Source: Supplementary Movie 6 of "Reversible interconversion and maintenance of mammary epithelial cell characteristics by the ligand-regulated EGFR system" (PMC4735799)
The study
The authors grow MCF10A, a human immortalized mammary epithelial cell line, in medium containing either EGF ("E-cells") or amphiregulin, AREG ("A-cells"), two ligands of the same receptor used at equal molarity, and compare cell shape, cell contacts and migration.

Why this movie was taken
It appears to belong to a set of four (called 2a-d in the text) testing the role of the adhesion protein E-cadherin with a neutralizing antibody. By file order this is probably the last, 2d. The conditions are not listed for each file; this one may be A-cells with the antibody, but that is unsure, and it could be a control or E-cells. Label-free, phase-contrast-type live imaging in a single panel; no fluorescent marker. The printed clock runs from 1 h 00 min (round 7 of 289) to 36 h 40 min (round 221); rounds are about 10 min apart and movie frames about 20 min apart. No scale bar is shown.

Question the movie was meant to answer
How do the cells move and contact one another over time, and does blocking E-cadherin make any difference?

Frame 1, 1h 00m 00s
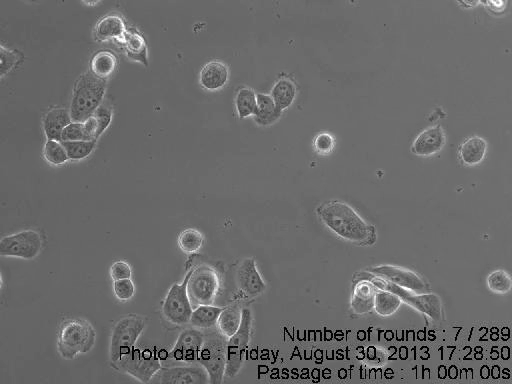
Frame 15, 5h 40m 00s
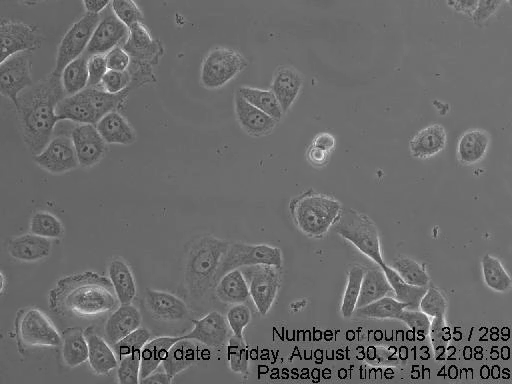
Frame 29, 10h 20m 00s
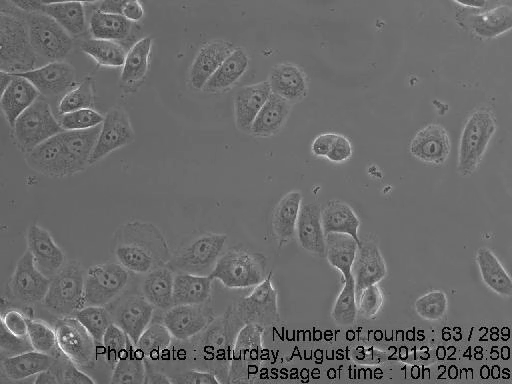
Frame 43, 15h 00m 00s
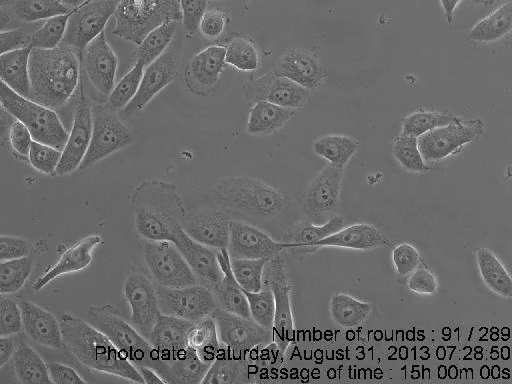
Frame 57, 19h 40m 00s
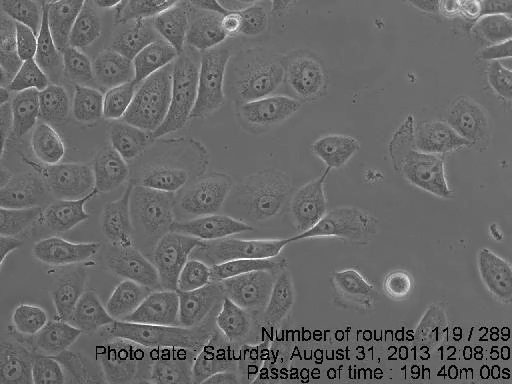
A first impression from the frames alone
Cells with few or no neighbours stay almost in place while cells in groups keep moving. Seen: the right-edge cell holds nearly the same position from 1 h until its division near 22 h. The right-hand pair and the upper-central trio hardly travel for 10 h or more. Over the same period grouped cells slide, break tethers and reshuffle, although free substrate surrounds the still cells. Inference: contact, local density or locally secreted EGFR ligand may stimulate motility here, which is the reverse of simple scattering. Slow cells may instead be isolated because they are slow. The contrast matters because the study asks how ligand and adhesion set migration.

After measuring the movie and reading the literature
Most lone cells sit still while groups move
In one movie of breast epithelial cells, four followed cells that began alone, and a few in small patches, barely moved for hours while cells in larger groups moved several times further, but at least two other lone cells did move and nothing here shows what sets the difference.

First, what could not be tested: no movie removes or imposes contact, blocks ligand shedding or reports ERK, and there is one field per condition. The cause is therefore open, and the sibling movies mostly do not support a general rule.

The movie is most likely AREG-grown MCF10A cells with E-cadherin antibody, judged by file order and Supp Fig 7a. The named cells are indeed nearly still. The right-edge cell stayed within 6 px for 19 h, the triangular cell within 6 px for 9 h, the upper single cell within 5 px for 3.7 h, and the right pair moved 9 and 11 px net in 9 h. That is four of four named cells that began alone, plus the triangular cell and, for 10 h, trio cell C. Fixed debris excludes drift. Across the field, points in one- or two-cell patches moved a median 2.2 px per hour early on, against 13 in large groups. Two other lone cells did move, one mid-field and one that had left a group, and some small patches were fast. Tracking lost most group points, and its false-match rate was not measured, so the size of the ratio is uncertain.

Of three siblings measured, one shows the contrast clearly but only early, one weakly and early, one not at all. Time since plating explains part of it. Early on, lone cells were alike in the control-like A-cell movie and here, while group cells differed, 5 against 13 px per hour. Later the control's lone cells were faster than these, so 'the antibody acts only on groups' is at most suggestive.

One new contact could be followed: the right pair touched near frame 32 and both cells then moved 7-11 px per 20 min by hand reading; one soon divided. Against contact as a switch, the trio, the daughter doublet and the tethered triangular cell stayed still while touching. Against a nearby diffusible signal, the right-edge cell ignored fast cells 60-70 px away. Slow cells simply staying alone remains a strong rival.

The paper plots pooled speeds in Supp Fig 7b and does not split them by neighbours in the passages read. The nearest papers opened concern a secreted EGFR ligand in MCF-10A and density in MDCK. The next test is to plate A-cells sparsely with antibody and score many cells before and after first contact, with and without EGFR inhibition.

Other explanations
1. Selection: cells are alone because they are slow (25%). For: right-edge cell still for 19 h; triangular cell still while its sister left; the ex-group lone cell was mobile. Against: both cells of the right pair changed speed within about 1-2 h of touching (1 event).

2. Slow spreading after plating (20%; imaging begins 6 h after plating, Supp Fig 7 legend). For: lone cells in s4 and s6 start slow and speed up; lone cells here start rounded. Against: spread lone cells here still slow at 15-20 h.

3. Short-range shed EGFR ligand (under 5%, not tested). For: cells without EGF look static in Supp Fig 1a; active-Vav1 MCF-10A secrete an EGFR ligand. Against: ligand is already in the medium; the right-edge cell stayed still with fast cells about 60-70 px away.

4. Measurement artefact (about 3% for the named cells; for the size of the group ratio it is not excluded, since the false-match rate was not measured).

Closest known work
Nearest opened: PMC4735799 (source; passages and supplement): pooled speeds with and without antibody. Left as new: a split by patch size in one field, and one touch-then-move event.

PMC1524963 (passages opened): MCF-10A expressing active Vav1 migrate via a secreted EGFR ligand; conditioned medium of GFP controls had no effect. Same line, different question.

PMC5507264 (passages opened): MDCK and B16F10 speed distributions vary non-monotonically with plating density and near neighbours' velocities correlate. Similar question, different cells; nothing on still lone cells beside moving groups in the passages read.

Abstract only: PMC8548211 (EGFR ligands in ERK waves), PMC3422298 (transient contacts and aggregation), PMC2910720 (p120ctn loss in MCF10A).

That contact or density can raise epithelial motility is, from memory, an old idea; I did not find and open a paper testing it in MCF10A with E-cadherin blocked.

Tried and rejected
Template tracking of about 130 nuclei over 10 frames served slow cells but lost or swapped fast group cells; replaced for groups by checked 1 h speckle displacement. Tracks of the right pair after f33, trio A and B after about f25-37, and the mid-field lone cell swapped or drifted and were dropped there; trio A to f33 in a check is discarded. Within large groups, displacement rose with local cover here (9.8, 14.1, 15.1), in s4 (6.4, 10.0, 11.0) and slightly in s6 (5.0, 5.4, 5.8), but not in s5 (12.4, 13.0, 9.5), so no dose effect is claimed. Late small-patch values in s6 rest on few points. Not run: false-match rate, cell-level bootstrap, tracking in s2 and s3. Seven literature searches found no direct match (eight in all counting the ligand query).

